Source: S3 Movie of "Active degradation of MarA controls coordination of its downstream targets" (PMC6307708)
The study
MarA, an activator of stress and antibiotic resistance genes, is normally degraded within minutes by Lon protease. The authors alter its half-life and use time-lapse microscopy and models to ask how this affects cell-to-cell differences in MarA and its downstream genes.

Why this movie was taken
It is an example of the degradation-protected strain, a companion to S2 Movie (wild type MarA). E. coli ΔmarRAB carry MarA translationally fused to CFP (estimated half-life about 30 min), expressed from the PlacUV5 promoter (0 μM IPTG in the methods), plus PinaA-YFP and PacrAB-RFP reporters. Cells grow on an agarose pad, imaged at 100×. Panel A: the microcolony, with a teal overlay that is presumably CFP, i.e. MarA-CFP level. Panel B: MarA-CFP fluorescence (A.U., axis 500-700) of each cell against time (axis 0-300 min). Images were taken every 3 min; no scale bar is visible.

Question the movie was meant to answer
How does MarA-CFP fluorescence in individual cells behave over time as a microcolony grows, and how do the cells compare with one another?

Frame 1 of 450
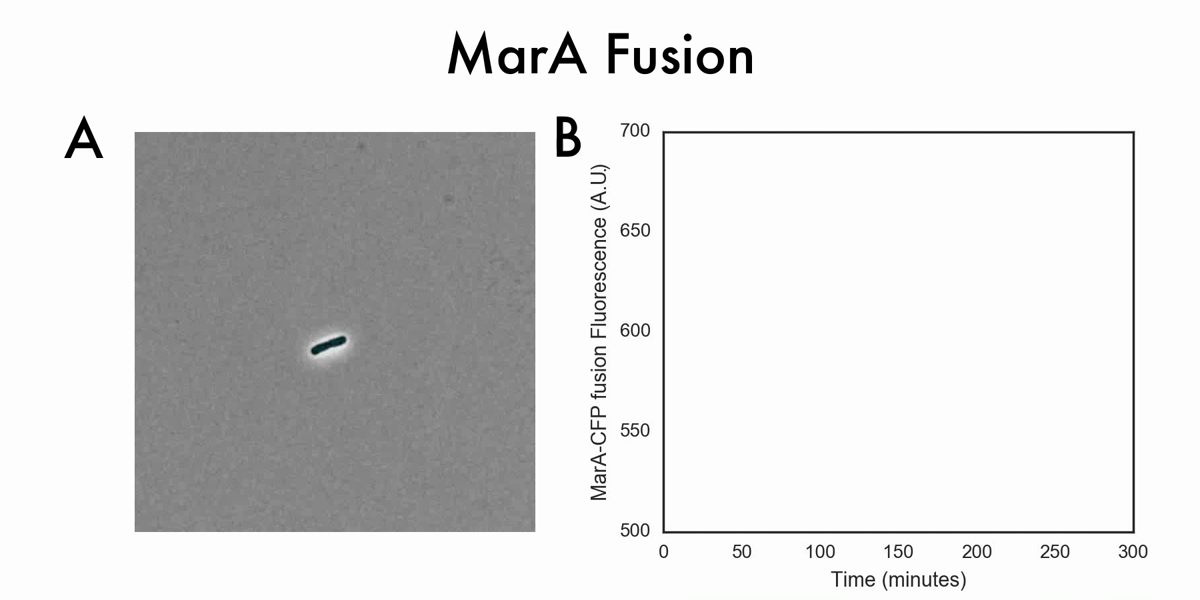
A single founder *E. coli* cell sits alone on the agarose pad, and every cell in the coming microcolony should descend from it. Normally MarA, a small AraC-family activator, binds marbox sites upstream of stress genes such as *acrAB*, which encodes efflux pump components, and Lon protease destroys it within minutes, so its level closely follows recent synthesis. Here the CFP fusion shields MarA, stretching its half-life to about 30 min, so growth and division should join proteolysis as important routes of loss. Deleting *marRAB* removes native MarA and its MarR/MarA feedback; the fusion comes instead from PlacUV5, presumably at leaky, LacI-repressed levels without IPTG. Slower turnover should average out expression bursts but let high or low levels persist longer, perhaps from mother to daughters. The experiment asks how that shapes differences between cells.

For now the founder is an intact, phase-dark rod with a slight narrowing near its middle, which may be an early division septum, though one frame cannot establish that. Only a faint MarA-CFP tint overlies it, consistent with low expression, but display scaling prevents a firm reading. The trace is still empty, so neither its MarA level nor any cell-to-cell variation can yet be judged.

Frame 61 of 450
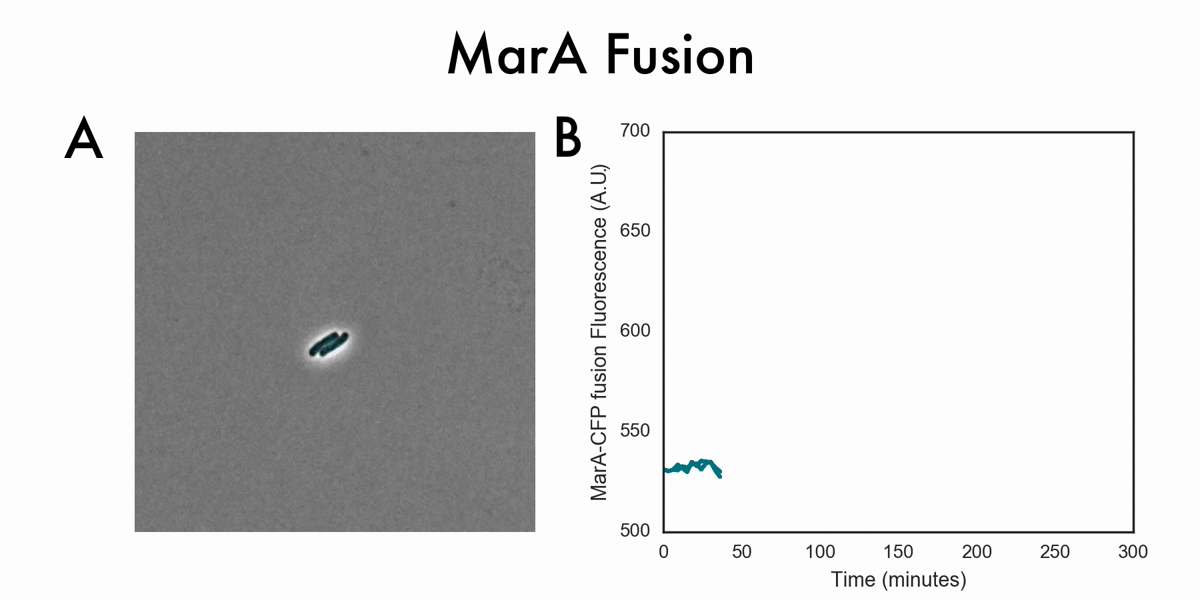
The founder completes division, confirming that its mid-cell narrowing was a septum. Its two daughters first bend at their new poles, then slide past each other as they elongate until they lie side by side. Cell growth probably drives this: each rod pushes against its sister while friction and adhesion to the pad resist end-to-end spreading, so the pair buckles at the weak junction.

MarA-CFP starts near 530 units, and the trace forks at about 6-9 min, when the sisters begin to be tracked separately. Neither sister drops by half, as expected if the signal is averaged over cell area: division splits molecules and volume together, leaving concentration nearly unchanged. Both sisters then stay within roughly 527-536 units up to about 36 min, crossing repeatedly. Shared inheritance of a slowly degraded protein could keep them alike, but differences this small may be measurement noise, and an unknown part of the signal is probably background. The slight late dip is too brief to interpret.

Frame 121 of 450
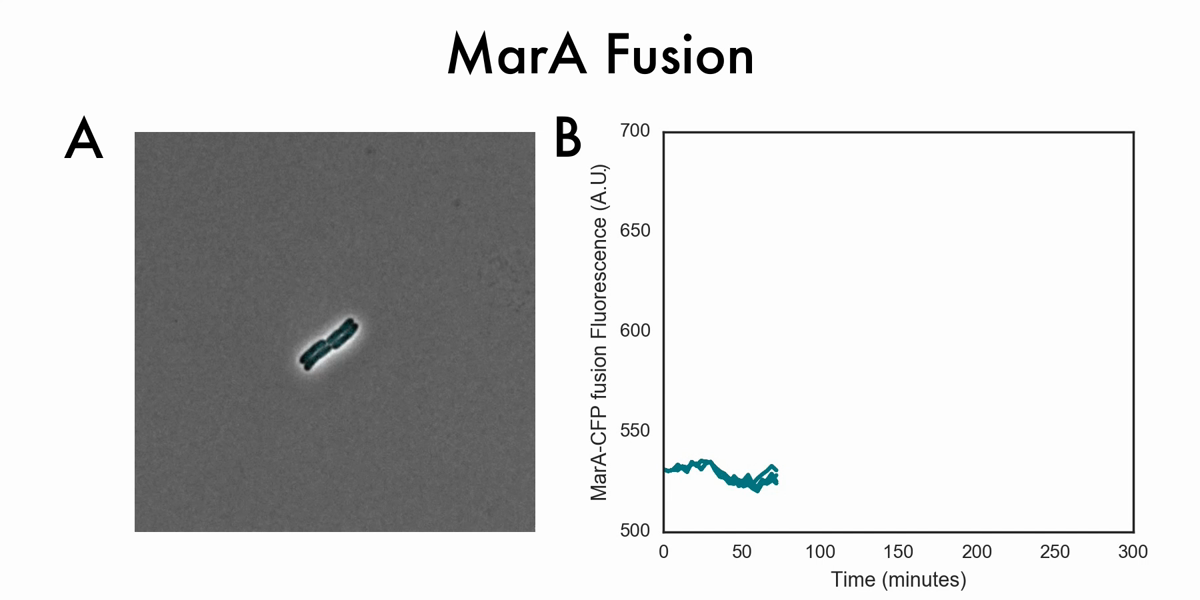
The two sisters divide almost together, at roughly 40-48 min, giving four cells: two side-by-side pairs meeting end to end. Counting from the founder's division, the cycle took about 35-40 min, and the similar timing suggests that the sisters inherited similar size and growth state. The four rods then lengthen without dividing again, extending the group along its axis.

MarA-CFP falls in both lineages from about 535 units near 30 min to the low 520s by 50-60 min. The decline begins before division, so partitioning did not start it. Loss by growth and degradation probably exceeded synthesis for a while, with growth contributing appreciably at this cycle time, although a shared background drift could also lower both traces.

The traces then recover unevenly: one cell climbs to about 533 while the others reach roughly 524-528. This could be an early expression burst that slow turnover would preserve, but the gap is only a few units and brief so far.

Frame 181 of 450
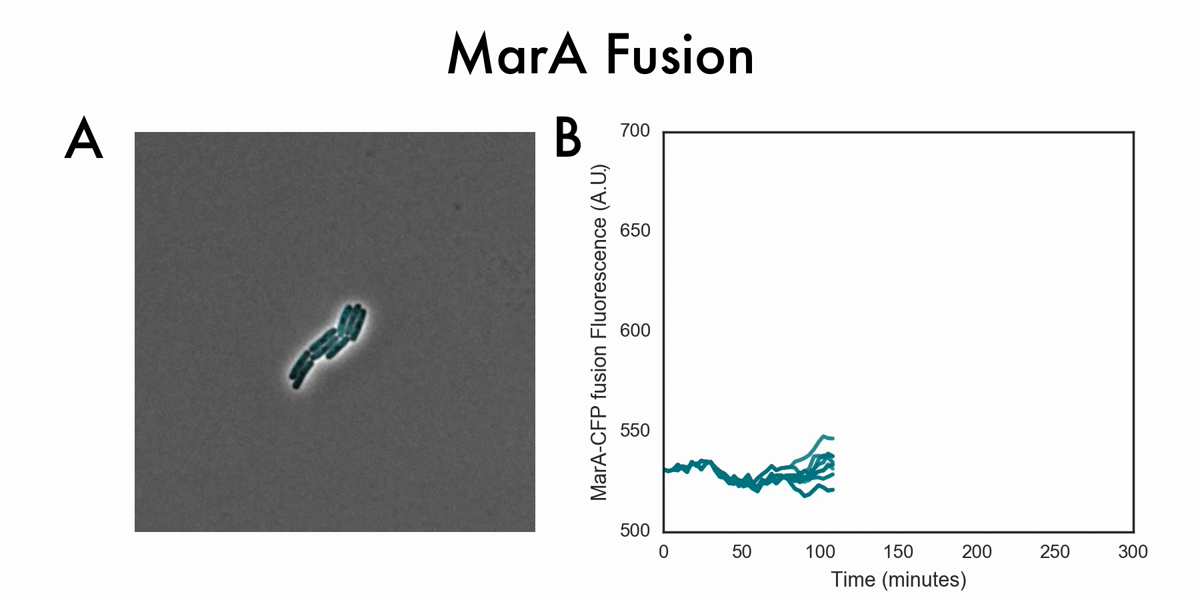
The four cells divide again at about 78-84 min, giving eight. The cycle is still about 35-40 min, so this level of MarA-CFP has not visibly slowed growth. The chain then buckles at one end: sister rods slide past each other and pack side by side, while the opposite end stays extended.

MarA-CFP levels now separate. The spread widens from under 10 units to about 27, with one cell near 547 and another near 521. The earlier high cell, at about 533, divides near 83 min; one daughter carries on up to become the top trace, while its sister drops back to about 530 within a few minutes. Inheritance alone therefore does not set the level, and whatever lifts the top cell was not shared by its sister. If the 30 min half-life reflects degradation alone, adding growth would halve an unreplenished excess in about 17 min, so a persistent, growing gap needs continued unequal synthesis or a lasting difference in surroundings.

Most cells rise after about 90 min, so synthesis probably exceeds loss. However, brightness already follows position: the rods at the loose end are the dimmest and those in the packed end the brightest, so light from neighbouring cells could add to the rise and the gap. The low cell's brief drop just after division may reflect uneven partitioning, cell-outline error or its exposed position.

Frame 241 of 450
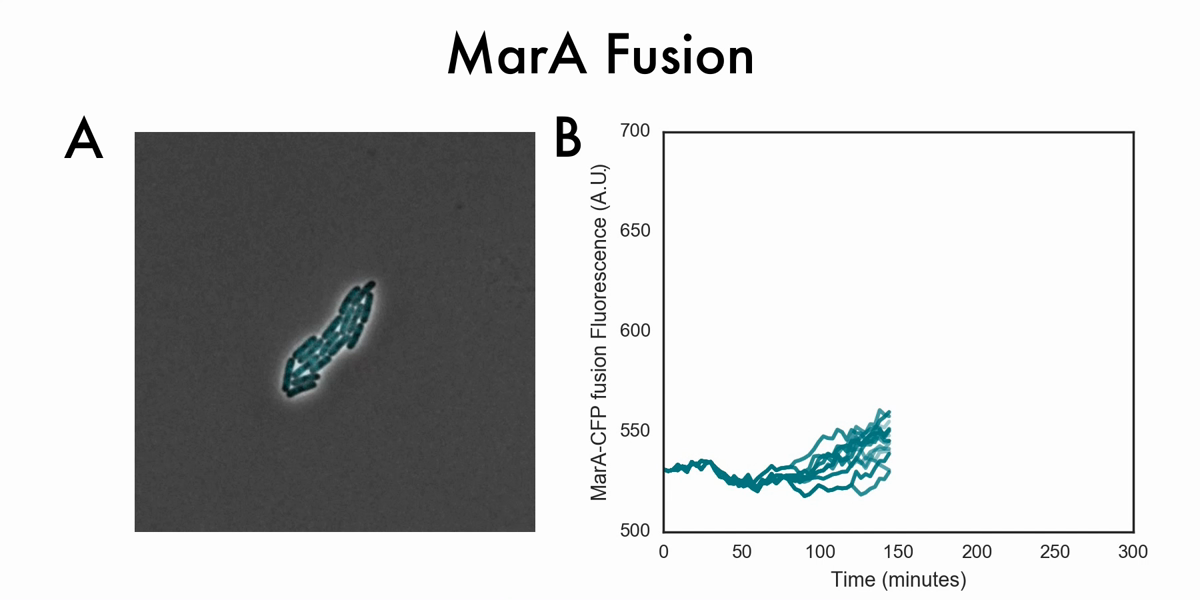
The colony divides again, reaching about 16 cells mostly between 114 and 130 min, so the cycle remains near 40 min. At the looser end, elongating daughters push their poles apart, swing across one another and fold into a compact cluster, as expected when growing rods push against neighbours and the pad resists outward sliding. At the other end, one rod begins to be pushed out beyond its neighbours.

MarA-CFP rises in most lineages, from about 521-547 to 530-560 units, so synthesis probably still outpaces growth dilution and degradation. The spread reaches about 36 units near 138 min and ends near 31: most cells now differ around a shared upward trend. The former high lineage plateaus near 550 while others catch up, so an early lead does not keep growing. The low lineage splits near division, but its lowest branch climbs after about 130 min. One trace goes the other way, falling from about 537 to 531 after 132 min.

Dimmer cells sit at the exposed ends. The low branch rises as the looser end packs together, and the falling trace may be the rod emerging at the opposite end, so light from neighbours probably exaggerates both the differences and the increase.

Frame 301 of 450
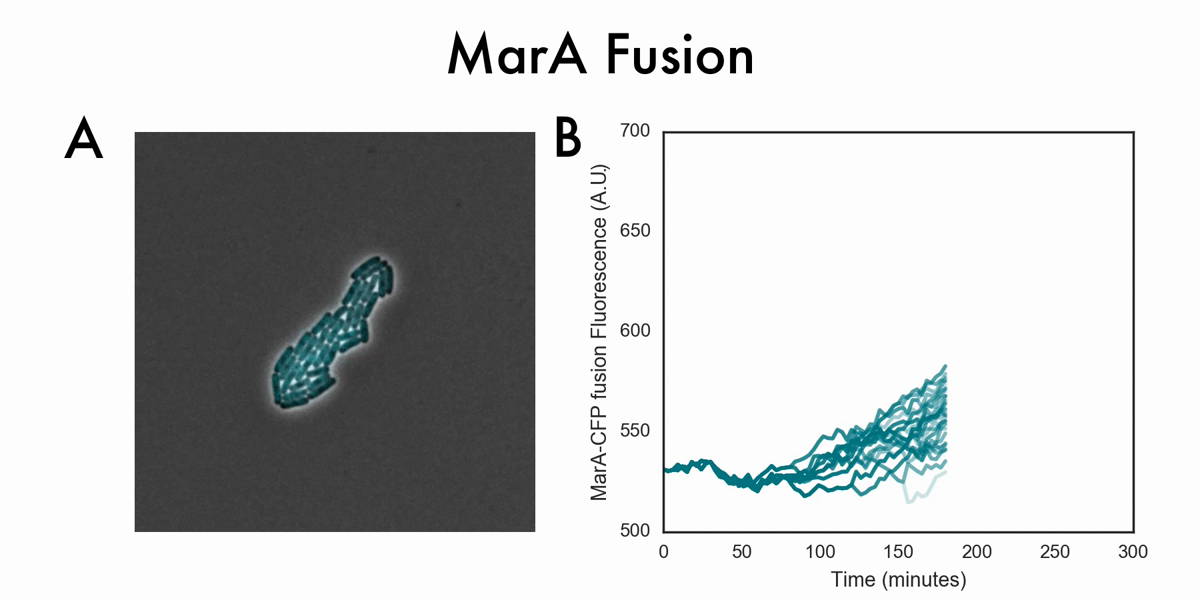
The colony passes through another round of division, roughly doubling to about 30 cells, while MarA-CFP keeps rising. Most new branches appear between about 150 and 175 min, so growth continues at close to the earlier pace and synthesis probably still exceeds loss. Cells also diverge further: the highest climbs from about 560 to 583 units and the lowest starts and ends near 530, widening the range from about 30 to more than 50.

The lowest trace shows how strongly position can affect these values. Its parent falls to about 525 units as growth pushes it out at the narrow end, then divides near 153 min. One daughter is read at about 533, the other at about 515: their average matches the parent, so no MarA-CFP need have been lost. The low daughter is probably the tip rod, which is less than half as bright as nearby packed cells. It stays near 515-520 while it juts out, then regains about 530 between 168 and 181 min as it swings round and packs against the flank.

A split this abrupt is too fast for dilution or 30 min decay, and the recovery coincides with the gain of neighbours. In other bacterial microcolonies, light from adjacent cells makes packed cells look brighter than isolated ones of equal content [PMC11368818]. That best fits the tip's history, though uneven partitioning at division cannot be excluded. Elsewhere, true differences in synthesis, carried forward by slow turnover, probably contribute too.

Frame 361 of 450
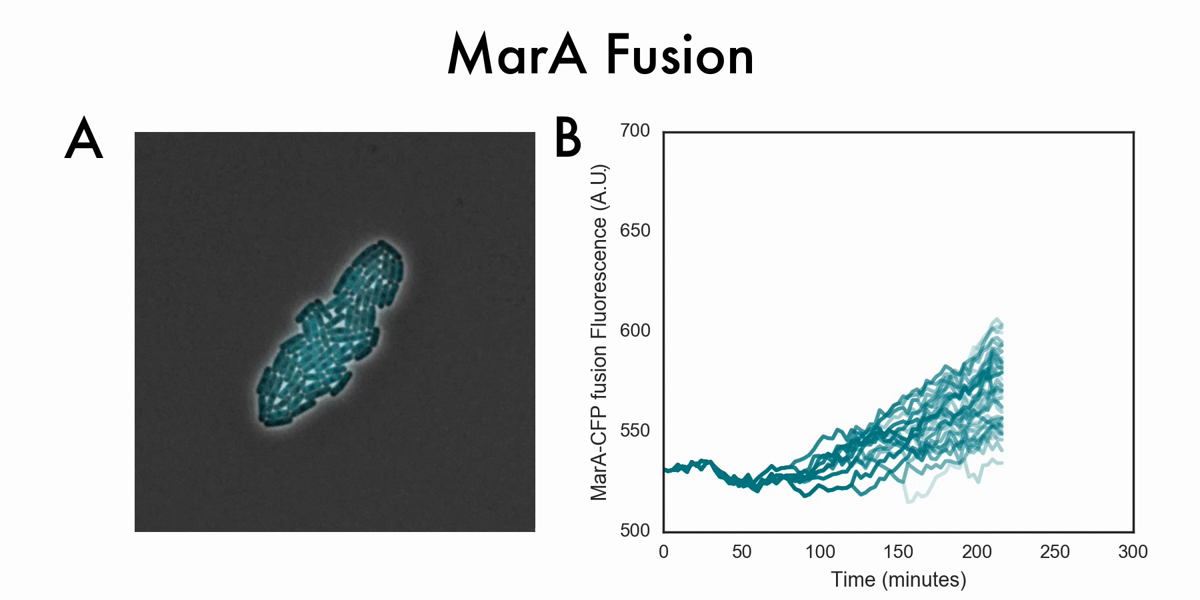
The colony completes roughly another doubling, to about 60 cells, with most new branches appearing around 190-210 min. Growth is slightly slower at most: colony area doubles in about 41 min, against about 36 min earlier. Elongating rods push against one another until the narrow waist gives way: cells there swing across the colony's long axis, bulge from the flanks and turn the narrow chain into a broader, more continuous patch.

MarA-CFP continues to fan out. The top lineages climb from about 583 to 605 units. The lowest trace branches off near 192 min, dips to about 525 by 201 min and returns to about 535, so the range widens to about 70. If the 30 min half-life reflects degradation alone, growth and degradation together should give an effective half-life near 17 min, and constant synthesis would level off within about an hour or so. A rise lasting over two hours therefore implies increasing synthesis or a growing optical contribution.

Interior cells look brighter than those at the rim, so neighbours' light remains a serious alternative. In simulated and real bacterial microcolonies it raises mean apparent brightness as the colony grows and makes central cells look brighter [PMC11368818]. Because the spread grows along with the mean, it need not signify greater relative variability.

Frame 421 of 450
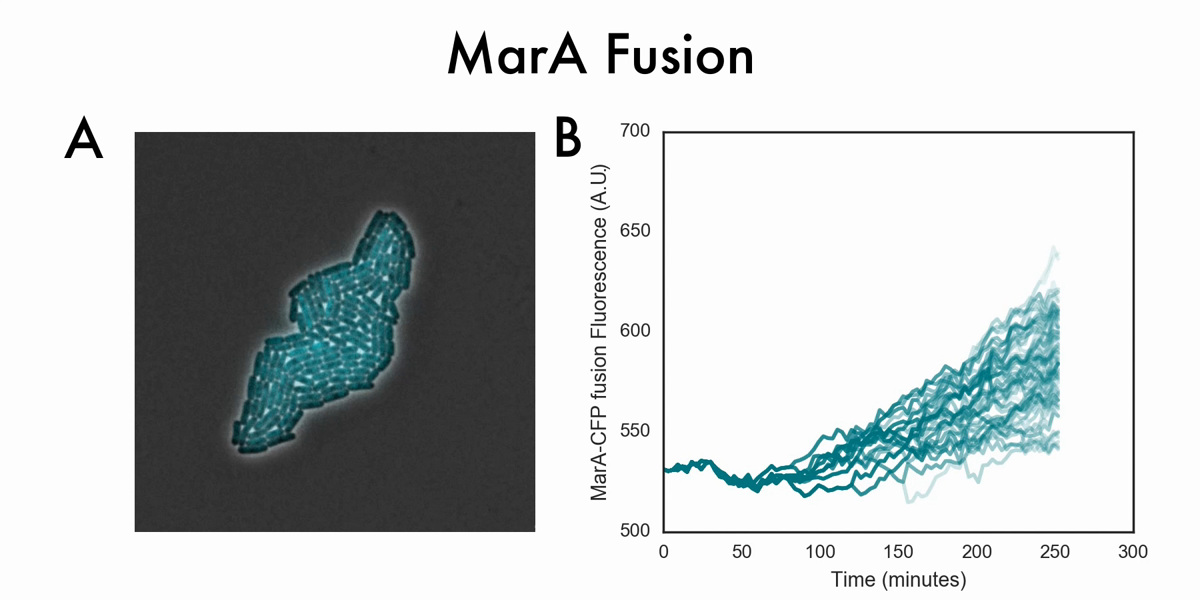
The colony goes through most of another doubling, to perhaps 100 or more cells, although growth is now slowing modestly: its area takes about 46 min to double, against about 36 min at the eight- to sixteen-cell stage. Elongating rods swing out from the middle and pack along the flanks. They fill the clefts of the former waist on one flank and one of the two on the other, leaving a single deep notch, while aligned files of cells extend the two narrow ends.

MarA-CFP now diverges mainly at the top. The main upper lineages reach about 620 units, but the lowest cells level off near 541 after about 222 min. That flat floor argues against a background drift shared equally by all cells. It fits either a balance between synthesis and loss in those cells or, if they lie on the rim, limited light from neighbours. A faint MarA-CFP glow now also spreads roughly one to two cell widths over the bare pad, showing that light does escape beyond cell outlines.

One faint trace draws away from about 237 min, nears 640 and stretches the total range to about 100 units. An expression burst held by slow turnover is possible. It may correspond to the brightest rods, which lie near the notch among similarly packed but dimmer neighbours; if so, crowding alone does not explain it. Interior cells as a group still look brighter than the rim, so position remains confounded with expression.

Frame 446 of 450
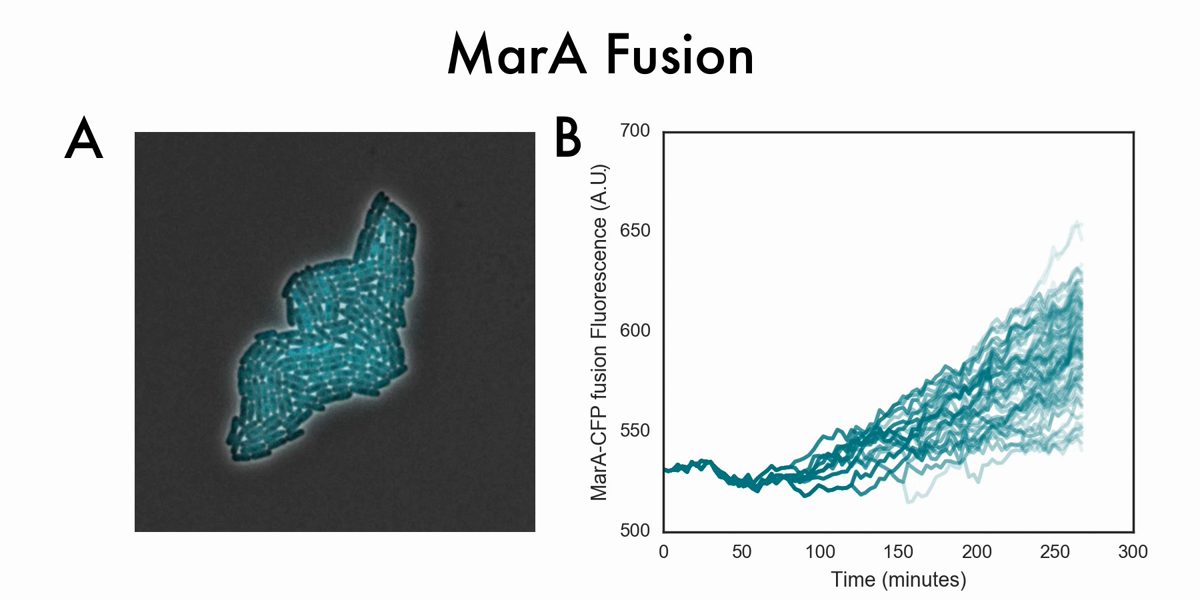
The colony keeps growing for about another 15 min, less than half a cell cycle, probably at the same slightly reduced pace. Elongating cells push the narrow tips outward and widen the flanks on either side of the remaining notch.

MarA-CFP continues to rise in most lineages. The main upper group reaches about 631 units while the floor stays near 540-545, stretching the total range to roughly 110. The outlier climbs to about 653, then appears to fork, with one branch near 653 and the other near 647. It has now stayed above the main group for roughly 30 min, which makes a brief outline error less likely. The brightest cells in the colony form a short file of rods just inside the notch and outshine most of the rods packed around them. If the outlier is one of them, which is probable but not shown, strong synthesis carried forward by slow turnover fits better than crowding alone.

Overall, the cells fan out gradually, consistent with slowly turned-over MarA carrying past differences forward, but the rim remains dimmer than the interior. This movie alone cannot show how much of the spread comes from half-life. The wild-type companion is not a like-for-like control either: it reports *marA* promoter activity through CFP on a scale of thousands of units, and it also shows a dip, a long rise, widening differences and a dim rim.

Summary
Synthesis from P*lacUV5* adds MarA-CFP, while growth dilution and degradation remove it. The fusion resists Lon, so its estimated 30 min half-life is comparable to the roughly 35-40 min cell cycle, and daughters can inherit part of their mother's level. The founder divides by about 6-9 min. Further rounds follow at about 40-48, 78-84 and 114-130 min, then around 150-175 and 190-210 min, producing more than 100 cells by about 267 min. Growth slows modestly: colony area doubles in about 36 min at 90-150 min and about 46 min after 210 min. Elongating rods slide, buckle and fold, turning a chain into an irregular patch.

MarA-CFP starts near 530 units, dips to the low 520s by 50-60 min, then rises in most lineages. The range widens from under 10 units to about 30 by 145 min, 70 by 217 min and 110 at the end. Increasing synthesis could explain the rise, but so could light from neighbours as cells pack together. Slow turnover probably helps past differences persist.

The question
The movie answers this partly. Individual cells fluctuate modestly around a slow upward trend, and related cells start alike and gradually fan out. The traces are nearly together at frame 121, separate by frame 241, and broadly spread at frames 361 and 446, finally from about 541 to 653 units. Ranks are not fixed: the early high lineage plateaus near 550 while others catch up, and one daughter of the first high cell rejoins the pack within minutes.

The measured pattern is clear, but its cause is not. Interior cells look brighter than rim cells, background is unknown, and the mean rises with the spread. The movie therefore cannot establish greater relative variability. Setting it beside S2 Movie does not settle what stabilization contributes, because S2 reports *marA* promoter activity rather than the MarA protein, on a scale of thousands of units.

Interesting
1. Rim cells are dimmer than interior cells, and probably one rod shows the effect directly. A parent read at 525 units divides into daughters at about 533 and 515; the low one, probably the rod jutting from the tip, recovers to 530 as it packs against the flank. Light from neighbours produces this pattern in other microcolonies [PMC11368818] and is likely here, though position-dependent physiology may add to it. Mixing fusion cells with non-fluorescent cells, and repeating with a constitutive stable CFP, would separate these.

2. MarA-CFP dips after about 30 min, then rises for over three hours despite steady division. The P*marA*-CFP colony in S2 Movie also dips, somewhat later, and then rises, so the course need not be special to the fusion. Cells may adapt to the pad, growth may slow, or crowding may add light. Replicate pads with preadapted cells, a constitutive CFP control and isolated cells in microfluidic channels would test this.

3. One faint trace draws away from about 237 min and reaches about 653 units. It may belong to the brightest file of rods, just inside the notch, which outshine most similarly packed neighbours; that would favour a strong expression burst over crowding. I have moderate confidence, because trace and cell are not explicitly linked. Tracing the lineage and checking whether PinaA-YFP and PacrAB-RFP follow could test it, with a MarA-independent reporter to exclude optical effects.

